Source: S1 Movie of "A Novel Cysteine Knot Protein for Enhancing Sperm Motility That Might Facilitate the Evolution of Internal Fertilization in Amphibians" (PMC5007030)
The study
The authors look for the gene encoding SMIS, a protein of the egg jelly of the internally fertilizing newt Cynops pyrrhogaster, and test how short synthetic peptides (P1, P2, P3) copied from different parts of its sequence affect sperm of newts and frogs.

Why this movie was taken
It belongs to the peptide tests on newt sperm. Sperm taken from the vas deferens of C. pyrrhogaster are suspended in modified Steinberg's salt solution (isotonic) containing 1 mM P3 peptide. The methods describe phase-contrast microscopy with a 10x or 20x objective, a digital high-speed camera and room temperature; sperm appear bright on a dark background. There is no fluorescent marker. The paper describes the tail of these sperm as having a stiff axial rod with an undulating membrane attached along one side. Single field, 362 frames; frame rate, time after mixing and scale are not given. No untreated sperm are shown in this file.

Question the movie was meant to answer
What do the sperm, and their tails, do in isotonic solution containing the P3 peptide?

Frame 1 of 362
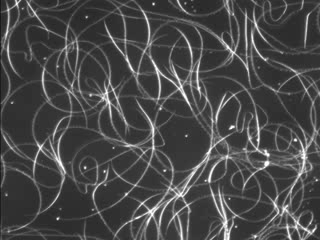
These are newt sperm, very long cells built for internal fertilization. Each has a slender, tapering head, probably the thicker, brighter curved stretches here, and a much longer, fainter tail. Along the tail, a stiff axial rod acts as a spine while the axoneme drives the undulating membrane beside it, whose undulation propels the cell (PMC4200841). Thrust therefore comes from ripples along the membrane rather than from whole-tail lashing. In work on *Cynops*, sperm stay quiescent until they are placed on the egg jelly, where SMIS starts them moving (PMC4200841), with Ca2+ entry as part of the response; fertilization happens through jelly, not in open water. The experiment asks whether P3, a short piece of SMIS, affects that machinery without the osmotic drop that activates many amphibian sperm.

The population is crowded, with cells crossing, lying in parallel bundles and gathering at bright knots. Most tails hold smooth, wide arcs, as expected of a springy rod, but a few are sharply folded into hairpins, perhaps bent or damaged. Some tails look faintly beaded or fuzzy, which could be membrane waves, but a still cannot separate these from overlap or defocus. Whether any membrane is beating remains open, and without untreated sperm here, activity could not be credited to P3 from this movie alone.

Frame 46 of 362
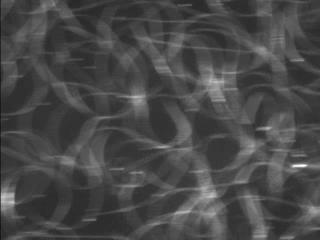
Many of these sperm are active: their undulating membranes beat, and thrust slides smoothly curved cells along their own arcs or swings them about. Beside the central gap, one sperm peels away from its bundle and sweeps into the open space. Its bright head pivots while the tip stays near the knot below, and its tail bows into a wide loop. Across the rest of the field, other arced cells shift along or across their starting positions while particles stay put, so a current is not carrying them. Fine, regular teeth line the outer edge of several tails, as expected of short membrane waves running along a rod that keeps its smooth curve. On some of these tails the teeth move along the edge from frame to frame, so they are travelling crests rather than a fixed ruffle, although frames this far apart in the beat cannot show whether the crests run from head to tail.

Sharply folded cells and tight knots hardly change, so activity is uneven. The final uniform sideways smear is the whole field shifting, probably a stage move, not a burst of swimming. P3 may have triggered this beating, but spontaneous activity remains possible.

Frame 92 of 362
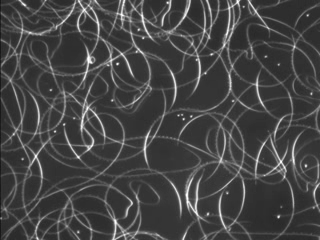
Undulating membranes are rippling along many tails while the axial rods hold their shape, so beating is not confined to one or two cells. The stage has moved to a neighbouring group of cells, and once it settles, regular fine teeth line the edges of many tails, with many short waves fitted along a single arc. On the long tail crossing the centre, the row of crests steps along the edge from one frame to the next while the tail itself stays in place, so the membrane is beating. The rod probably resists bending and turns these waves into a small, steady push.

In the short settled stretch, many smoothly curved cells slide a fraction of a head length. The head in the open centre advances tip-first down its arc, several others shift sideways or pivot, and in the crowded cluster one bright head emerges beyond a crossing. Tightly crossed and sharply folded cells keep their places, probably held by contact with glass or neighbours.

A sharply folded tail also carries teeth along its limbs, so folding is not a reliable sign of weak activity. The head-to-tail direction of the waves and P3's role remain unresolved.

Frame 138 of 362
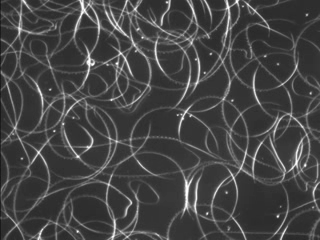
Several sperm now glide head-first along curved tracks, so the membrane waves are driving real locomotion. In the open centre, one cell's bright head slides down and around an arc by most of its own length, and its tail follows in nearly the same curve, closing into a wide loop. Another head emerges from the crowded cluster above and advances into clear space. Nearby particles scarcely move, so flow cannot account for this.

The path probably curves because the rod holds a bend while the membrane pushes from one side, steering the cell along its own arc. Other heads shift sideways, and one joins a parallel group, perhaps through contact with neighbours.

The long toothed tail crossing the centre stays put throughout, as do sharply kinked cells. Its membrane is nevertheless beating: the whole row of evenly spaced crests steps along the tail by about a third of its spacing in most frames, steadily throughout. Steps this large leave the true direction and rate of the wave ambiguous. Membrane waves thus need not produce travel, probably where a cell is stuck to glass. P3's contribution still cannot be separated from spontaneous motility.

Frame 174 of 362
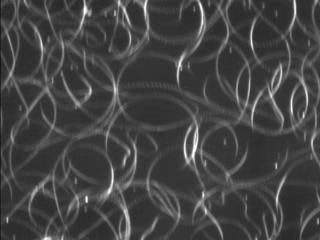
Continued membrane beating keeps carrying sperm forward along curved tracks, and in this crowd the tracks now bring heads together. Above the sharply kinked cell beside the dark gap, one head slides along its arc, reaches a neighbour's head, and overlaps it until the two bow apart in the middle as a narrow lens. The closely packed heads near the central gap open into a similar lens, and a head from the group above descends until it meets a stationary one. Particles hold their places during these moves, so the cells supply the motion; only the final vertical smear is a stage shift.

The lenses probably arise because stiff, curved heads cross at both ends while thrust keeps them pressed together. Sticky surfaces could also hold them, and nothing here shows specific recognition.

The long central tail stays put with its evenly spaced membrane crests, again showing waves without travel. The motility seen earlier is sustained, but its trigger remains unproven.

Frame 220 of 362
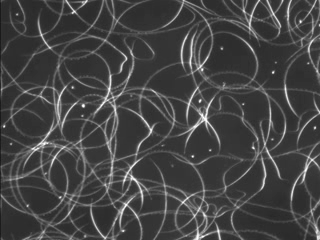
Membrane beating now carries more sperm around closed, ring-like paths, with tails following the heads' arcs. The sperm looping around a lone particle beside the lens-shaped pair shows this best: its head works around the arc while the whole ring moves sideways over the particle and keeps nearly the same radius once closed. The particle hardly moves relative to its neighbours once the stage settles, so the cell supplies the motion. A constant radius fits a circle set by the rod's own bend, while contacts with neighbours probably push the circle off its first centre. Regular crests ride the outer, convex edge of several rings, as expected if the membrane runs along one side of the rod, and on some tails they visibly move along the edge.

Contacts between cells are temporary. The pair of heads that formed a lens separate at their ends and lie nearly side by side, which weakens my suggestion of sticky surfaces. Just below, another head slides across a neighbour and the two stay crossed, while a thick bundle of tails nearby loosens into separate strands.

Sharply kinked cells keep their bends, suggesting damage or a lasting deformation. Whether P3 started this motion is still untested here.

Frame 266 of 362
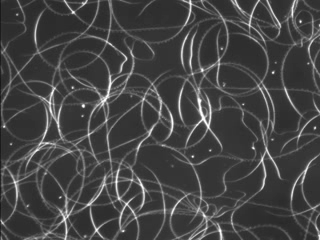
The sperm keep gliding along their own curves, and encounters between them look mechanical: cells slide past, cross and move on without lasting attachment. Beside the central gap, one head that met a kinked cell at a sharp corner continues around its arc and curves down past it, while the kinked cell keeps its shape and place. That corner was therefore a crossing of two cells, so some of the "sharp folds" I described earlier may also be crossings, though other kinked cells remain genuinely bent.

Just below, a moving head bows against its neighbour to form another lens, and the nearby tail bundle separates further. The ring around the lone particle drifts farther past it and then settles, with its radius almost unchanged, which again points to a rod that keeps its curvature; at its trailing side, a tail drawn across the ring is thrown into a loose S-shape. Particles hold still throughout, so membrane thrust, not flow, probably drives these rearrangements, with the stiff rods and heads turning collisions into sliding.

Fine crests persist on both travelling and stationary tails, and on many of them the crests move along the edge. Activity is sustained in the peptide solution, but what started it remains open.

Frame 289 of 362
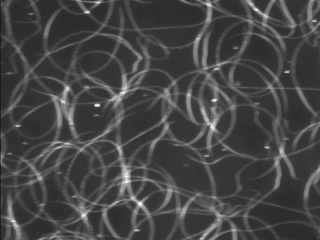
Sperm are still travelling head-first, and whole cells now follow their own tracks. Left of the central gap, the faint free end of one tail draws steadily up and away along its line, as expected when the head pulls the tail after it. Toothed edges persist, so beating membranes are probably still supplying the thrust.

In the adjacent ring, a curved head bows outward until it meets its neighbour, while its lower end barely moves. Just beyond, another head swings from slanting to nearly upright until its tip reaches a stationary particle. Pushing with one end held by contact probably turns thrust into pivoting. In the lower cluster, a head shifts sideways and crosses another.

Sharply bent cells remain in place. The final sideways smear is a stage move, so it gives no evidence of a swimming burst or halted beating. Activity has not visibly faded in P3, but causation remains untested.

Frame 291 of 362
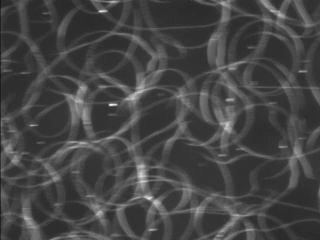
The sperm make no resolvable progress of their own in these two frames, an interval too short for their slow gliding to show. Heads, tail rings, sharply bent cells and particles all shift together and keep the same spacing, so this is the stage moving toward a neighbouring group of cells, not a swimming burst.

Even the loosely looped tails travel with the particles without lagging or distorting, which suggests that cells and fluid sit in a thin layer carried along with the slide. Stiff rods and crowding probably also help the arrangement hold, although so brief a move tests this only weakly.

The motion smear erases the fine membrane crests chiefly on tails lying along the direction of travel, so their loss there is not evidence that beating has stopped. The earlier picture of sustained activity in P3 is neither strengthened nor weakened.

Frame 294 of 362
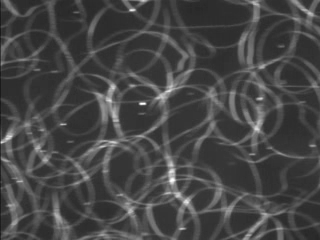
The sperm are carried along by the stage, with at most a slight shift of their own: among the crossing heads on the far side of the central gap, arcs probably creep by about the width of a tail against the particles. That is no more than gliding at the earlier pace would give in three frames, and smear makes it uncertain. The sharply bent cell and most rings keep their spacing to the particles, whose streaks shorten as the stage slows. Heads that seemed broad become slender, and a bundle beside the brightest particle separates into strands. That is fading motion blur, not cells narrowing or parting.

The sperm entering from the neighbouring area hold the same smooth arcs, near-closed rings and crossings, so this posture is widespread in the preparation. It probably reflects the axial rod's own bend more than any local crowding, although shape alone cannot show that these newcomers are swimming.

Faint cross-bands are visible on a few tails, possibly membrane crests, but the remaining smear prevents any reading of beating. Whether activity continues in P3 must wait until the field settles.

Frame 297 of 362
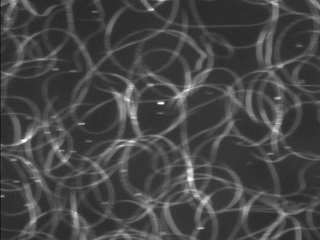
The sperm probably keep gliding beneath the stage motion. While the stage carries the whole group along at a nearly steady pace, the arcs of the crossing heads on the far side of the central gap shift slightly against the particles, by about what three frames of the earlier gliding would give. The sharply bent cell and the heads beside the brightest particle keep their spacing to the particles. Another cluster enters with the same smooth arcs and overlapping heads, so the curved posture still looks typical of the preparation.

Cross-bands remain on several cells lying across the direction of travel, including the heads beside the brightest particle. Those heads were smooth before the stage moved, so their bands are more likely smeared crossings than membrane crests. On crest-bearing tails lying across the motion, smear does spare the crests, so some other bands may be real. The bands' detail varies too little to show waves travelling, so neither continued beating nor an effect of P3 can be judged from them.

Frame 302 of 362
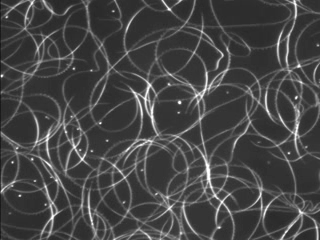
The sperm are still gliding while the stage moves. Measured against the particles, the ring above the sharply bent cell slides along its track, a crested arc left of the small particle cluster pushes outward, and the crossing heads beyond the central gap shift. The sharply bent cell, the hooked tail and the heads beside the brightest particle keep their places, so activity remains uneven rather than suspended.

The newly entered sperm carry fine, regular membrane crests along many of their tails, so the wave-bearing tail looks widespread in this peptide preparation rather than a feature of the first groups of cells. As the stage slows and the smear clears, teeth sharpen along the convex edges of several near-closed rings, while the rods beneath keep a smooth curve. Five smeared frames are too few to follow waves on these tails, but the crest travel seen earlier makes beating more likely than static ruffles.

In a radiating knot of cells at the edge of the group, one tail is thrown into tight, irregular coils, possibly from a damaged or slack rod. The bundle beside the brightest particle resolves into smooth, bright crossing arcs, probably heads. P3's role remains untested.

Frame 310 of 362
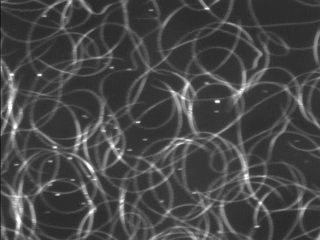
Several sperm keep moving on their own while the stage carries the whole group along. Judged against the particles, two curved heads left of the small particle cluster draw closer together, the crested arc beside them continues outward, and heads lower down slide along their arcs. The sharply bent cell, the heads beside the brightest particle and the loosely hooked tail inside the large ring keep their spacing and shape, so the field does not simply deform during the move, and fluid and cells seem to travel together as a thin layer.

The fine membrane crests, still visible on several tails as the interval begins, fade as the particles streak, so this loss says nothing about whether beating stopped. The heads beside the brightest particle are smooth while movement is slow and become cross-banded only as it speeds up, so those bands are smear rather than membrane crests.

Another dense bundle of sperm enters at the edge, with overlapping, gently curved bodies. Crowding and curvature thus extend across the preparation. Gliding continues among the cells already in view, but any effect of P3 cannot be judged.

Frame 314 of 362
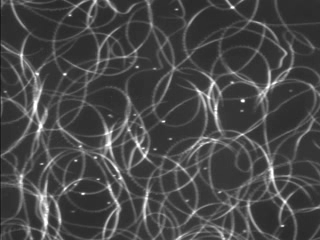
Two sperm heads now meet. Left of the small particle cluster, two curved heads close the gap between them and overlap as one upright bundle, while the particles beside them keep their spacing. The crested arc next to them also moves on, so gliding continues although the stage carries the group along in a stop-start way. The sharply bent cell, the hooked tail inside the large ring and the heads beside the brightest particle do not move of their own.

Fine membrane crests are clear again along the left-hand rings and on a tail running beside a straight, bright stretch, probably a head. They blur as the particles streak and return as the motion eases, so the ruffled membrane itself persisted and its earlier fading was smear. Wave travel cannot be followed through these smeared frames, but the crest travel seen earlier makes continued beating likely.

The bundle that was entering at the edge now proves to be several gently curved cells crossing at shared points, with a second radiating knot beside it. Stiff, curved cells probably jam and align like this in a crowd, although sticking at the crossings is possible. P3's role cannot be judged.

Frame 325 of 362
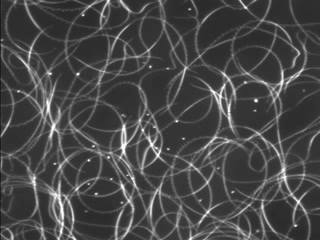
One sperm head now slides across another and begins to pull clear. In the upright bundle just above the widest ring, where two heads had come to lie one over the other, one side stays in place while the other moves off, opening a narrow lens whose ends stay joined. The slit appears only after the bundle is already sharp and then grows frame by frame, and nearby particles keep their spacing, so neither clearing blur nor flow explains it. Membrane thrust probably carries the moving head on along its curve, much as in the earlier lenses, although passive springing apart is possible.

As the stage slows, fine crests sharpen along many convex tail edges, including rings where smear had hidden them. Their wide, even spacing along smooth rods fits the continued membrane beating seen when crests could be followed. The hooked tail and sharply bent cell hold their shapes, so movement remains uneven. Activity extends beyond the first groups in P3, but the peptide's role is still untested without untreated sperm.

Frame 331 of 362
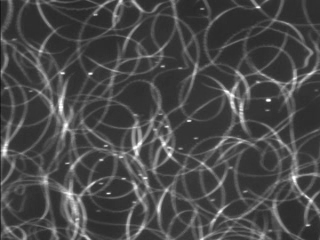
The moving head keeps sliding away from its upright neighbour: the lens roughly doubles in width over the sharp frames of this short interval. One side stays where it was while the other advances and the ends remain crossed, so this is one cell continuing past another rather than two springy heads resting in balance. Membrane thrust is the likely cause, since nearby particles do not move with the head.

Fine crests remain along the toothed lower rim of the ring beneath the lens and along several neighbouring tails while the stage creeps slowly. They are probably beating membrane, but their travel is hard to follow while the stage moves. They fade only when the stage speeds up at the end and the particles streak, so this is not beating stopping.

The sharply bent cell and hooked tail keep their shapes, while another group of curved, crossing sperm enters at the edge. P3's role remains untested.

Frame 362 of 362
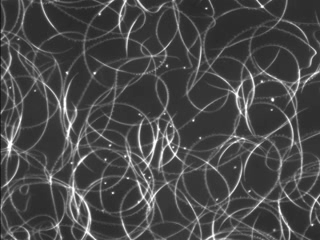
With the stage settled, the sperm show clear movement of their own: membrane thrust is probably still sliding the curved heads along and past one another. The lens between the upright heads more than doubles in width, with one head staying in place and the other moving steadily away while nearby particles stay put. Beside it, packed heads spread apart, and near the brightest particle two heads bow into another open lens. The bright knot at the lower right comes apart, and the bundle by the small coiled tail loosens, so contacts remain temporary. Within the large ring, one arc withdraws as its cell apparently moves on.

Fine crests line the convex edges of many tails, and on a number of them the crests travel along the edge from frame to frame, so these membranes are beating on smoothly bent rods; frames are too widely spaced to tell which way the waves truly run. The sharply bent cell, hooked tail and coil barely change, so activity is uneven. Sperm in P3 thus remain motile to the end without osmotic dilution, but only untreated sperm could show that the peptide started it.

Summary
Newt sperm separate support from propulsion: a stiff axial rod holds the tail in a smooth arc while the undulating membrane beside it ripples and pushes. In frames 1–46, many arced cells already slid along their curves, one swept out of its bundle, and fine membrane crests moved along several tails. By frame 92 crests were common, and by frame 138 heads were gliding along curved tracks with their tails following, while nearby particles stayed still. In frames 174–289, sperm circled, met, bowed apart into lenses and slid past one another, although some crested tails and sharply bent cells stayed put. Stage moves in frames 291–331 often smeared the crests but did not interrupt locomotion: measured against the particles, cells kept gliding, and by frame 314 two heads had met as an upright bundle. One slid past the other from frame 325 to 362, opening a widening lens. By then bundles had loosened and crests lined many tails. Uneven activity therefore lasted to the end.

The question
The movie answers this partly. In isotonic solution containing P3, many tails carry a finely ruffled membrane that is beating, because crests travel along the edge in all three areas viewed, and many sperm glide slowly along curved paths while the rods stay smoothly bent. Gliding is clearest in frames 92–138, 198–289 and 335–362. The crests step by a large part of their spacing between frames, so beat frequency and head-to-tail direction remain unresolved, and the proportion of active cells was not measured. Osmotic dilution is not needed for this activity. The paper's movie of the same species in egg-jelly extract shows similar gliding along smooth arcs, but this movie cannot show that P3 caused the motion: there are no untreated sperm, no control peptide and no view before mixing.

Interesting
First, crests run along tails that do not travel, notably the long central tail at frames 92–166. Membrane beating is therefore separable from progress, perhaps because cells stick to glass. I am confident of the beating and the mismatch, less so of the cause. High-speed imaging on non-stick and sticky surfaces, or in viscous medium, could test this.

Second, crests often ride the convex edge of near-closed rings (frames 220, 302, 362), and one closed ring drifted well past a fixed particle with almost no change in radius (frames 209–264). The rod's bend may set the circle, while thrust and contacts move its centre. The pattern is fairly clear, the mechanism a guess. Tracking isolated sperm while comparing path curvature, rod curvature and membrane side, including in jelly, would help.

Third, heads repeatedly overlap, open into lenses and sometimes separate (138–220, 314–362). In the best-followed case one head stayed put while the other slid on, so the lens is a stage in passing. Stiffness and thrust probably produce this, though weak adhesion is possible. I am confident of the rearrangements, moderately of the mechanics. Immobilizing the axoneme, or varying density and surface coating, could separate these.

